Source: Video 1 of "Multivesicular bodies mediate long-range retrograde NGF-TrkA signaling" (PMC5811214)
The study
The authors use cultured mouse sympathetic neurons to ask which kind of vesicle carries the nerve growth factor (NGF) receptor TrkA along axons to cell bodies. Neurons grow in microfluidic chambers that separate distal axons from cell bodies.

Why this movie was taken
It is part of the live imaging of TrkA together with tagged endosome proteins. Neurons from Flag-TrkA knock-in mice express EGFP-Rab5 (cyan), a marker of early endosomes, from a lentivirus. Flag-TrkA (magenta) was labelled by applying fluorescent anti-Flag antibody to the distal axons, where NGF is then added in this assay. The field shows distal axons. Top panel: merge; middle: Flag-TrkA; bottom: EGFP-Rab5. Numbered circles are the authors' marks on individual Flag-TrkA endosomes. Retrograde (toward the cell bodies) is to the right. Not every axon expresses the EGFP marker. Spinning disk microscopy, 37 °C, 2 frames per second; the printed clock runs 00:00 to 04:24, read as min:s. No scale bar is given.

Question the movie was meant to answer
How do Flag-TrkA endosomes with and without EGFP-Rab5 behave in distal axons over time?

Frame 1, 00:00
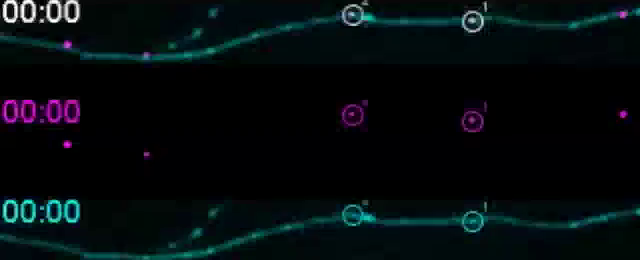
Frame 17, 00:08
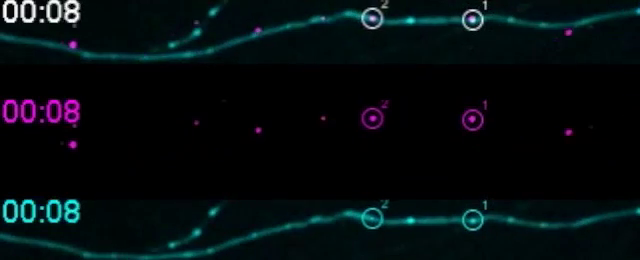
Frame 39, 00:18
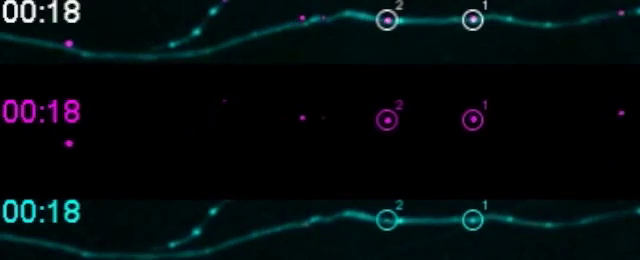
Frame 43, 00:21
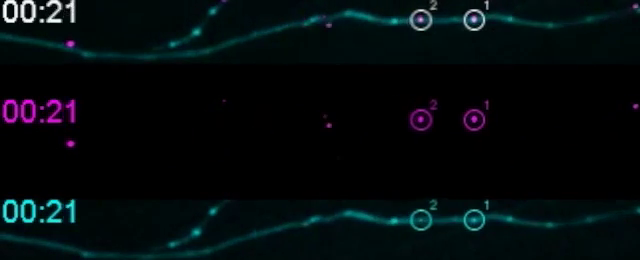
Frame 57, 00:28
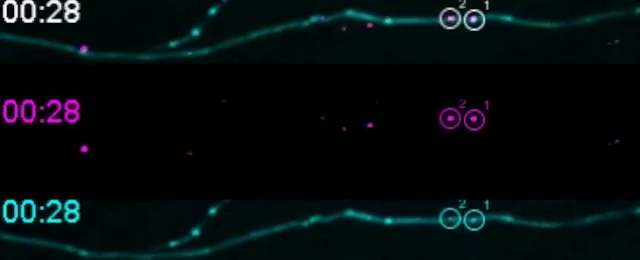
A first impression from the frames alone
Rab5-bearing TrkA endosome 1 stays parked while three low-Rab5 TrkA carriers travel retrograde past it. Frames: endosome 1 keeps its TrkA and a Rab5 spot in place for the whole movie. Endosomes 2, 3 and 4 run toward the soma, and away from existing Rab5 spots the Rab5 around them is about the level of the nearby axon. Established: Rab5 marks early endosomes, and maturation replaces Rab5 with Rab7. Inference: long-range TrkA carriers may be a post-early compartment such as a Rab7-positive late or multivesicular endosome, while early endosomes hold TrkA locally. Only one clear Rab5-positive case was sampled, and diffuse Rab5 could hide a weak coat.

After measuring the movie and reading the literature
Parked Rab5 endosome, moving carriers without clear Rab5
In this movie one nerve growth factor receptor vesicle carrying the early-endosome marker Rab5 stays parked while three of three marked receptor vesicles without clear Rab5 pass it toward the cell body, which is what the authors made the movie to show.

What cannot be tested comes first. There is no second Rab5 movie, the moving vesicles carry no late-endosome label in this one, and only one marked TrkA vesicle has clear Rab5.

Nerve growth factor receptors taken up at the axon tip must reach the cell body, and the question was whether early endosomes, marked by Rab5, carry them. The first reader's description holds. The single Rab5-bearing vesicle (1 of 1) is found in all 529 frames within about 5 pixels, with Rab5 at 1.73 times the axon beside it. Its slow shift mostly matches drift elsewhere in the field, though one reference disagrees. The three marked carriers (3 of 3) travel 271 to 451 pixels toward the cell body, at about 6, 16 and 9 pixels per second (positions).

The circled carriers seem to hold a faint cyan spot. It is a narrow dot that keeps to the circle's centre, so I infer that it is the tracking mark. I therefore turned to vesicles without circles. Of seven retrograde tracks, none shows a clear Rab5 excess; their mean is -0.002 of axon level, against 0.023 beside them. Two of those tracks may join several vesicles. Against this reading, 7.2% of single moving detections exceed 0.3, and small groups near x 390, 490 and 530 are high. These may be crossings over Rab5 spots, or a coat on a few carriers.

The measurement can see a coat when one is there: in the Rab7 movie the moving vesicles carry a strong, broad signal. The CD63 movie looks similar by eye only.

The interpretation, that long-range carriers are a later compartment, is not tested by this movie but is the paper's conclusion. The Video 1 legend says the same thing about the same four vesicles. Figure 2 counts 168 Rab5 and 207 Rab7 endosomes, Rab5 gives way to Rab7 over an hour in fixed cells, and electron microscopy finds most receptor in multivesicular bodies. The assay scheme and a TrkA-only kymograph add no conflict. A similar sequence in motor neurons is reviewed in PMC6282995.

The split is not absolute. A minority of Rab5-positive vesicles move retrograde, a few Rab5-poor ones are slow or park, chance overlap at vesicle 1 is not excluded, and Rab5 endosomes travel far in hippocampal axons. The finding is real, reasonably read and already published with this very movie, so nothing new is left.

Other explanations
1. Movers carry a weak Rab5 coat hidden by diffuse EGFP. For: mean detection excess 0.065, with 7.2% above 0.3, and local highs near x 390, 490, 530. Against: 0 of 7 tracks above 0.3, mean no higher than the 10 px control. About 10% for most movers.
2. Movers run in an unlabelled axon beside the labelled one. For: not every axon expresses EGFP; a spot near x 327 sits about 5 px off the axis and three unmarked tracks 2.5-3.1 px off. Against: movers 2-4 follow the labelled axon's bends across the field. About 10% for 2-4; not excluded for some unmarked tracks.
3. Sequential imaging shifts Rab5 away from fast TrkA. For: channels were taken consecutively. Against: no displaced peak in the ring-aligned cyan profile; Video 2 movers still show marker. About 5%.
4. Endosome 1 is a chance overlap of parked TrkA with a static Rab5 spot. Not excluded: both stay put and resolution cannot separate them. About 15%.
5. The faint cyan dots in circles 2-4 are Rab5. Very unlikely: they follow the circle centre (shifts of only about 2 px available), and Figure 2c without circles shows the passing spot magenta. Under 5%.

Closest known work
Nearest: PMC5811214 (source, opened): same movie and same claim, with counts. Nothing is left as new.
PMC6282995 (review, opened): describes Deinhardt et al. 2006 in motor neurons: cargo goes first to an oscillating Rab5 organelle, then to a Rab7 compartment. Same principle; different neuron and probe. The 2006 paper was not found in the search and not opened.
PMC5856830 (opened): retrograde TrkA endosomes in sympathetic axons overlap about half each with Rab7 and Rab11; adds Rab11, no early marker tested in axons.
PMC6385319 (opened): Rab5/APPL1 endosomes move long distances retrogradely in hippocampal axons; a contrary case in another neuron.

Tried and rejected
Automated linking of circle positions failed on #3 and #4; ring positions used. First drift check returned no data; repeated with new references, which disagree in part. Raw cyan at circle centres as Rab5 was rejected as an overlay dot. An off-centre test at 2.5 px or more had no patches. The Video 3 circle detector locked onto other spots; its numbers are discarded and Video 3 rests on viewing. The first Video 2 run included false rings and was replaced by a check. Parked spots near x 327 were dropped as about 5 px off the axis. Parked TrkA near x 185 (Rab5 about 1.15-1.25) and x 315 (2.09, on a Rab5 spot) were not used as Rab5-negative cases.

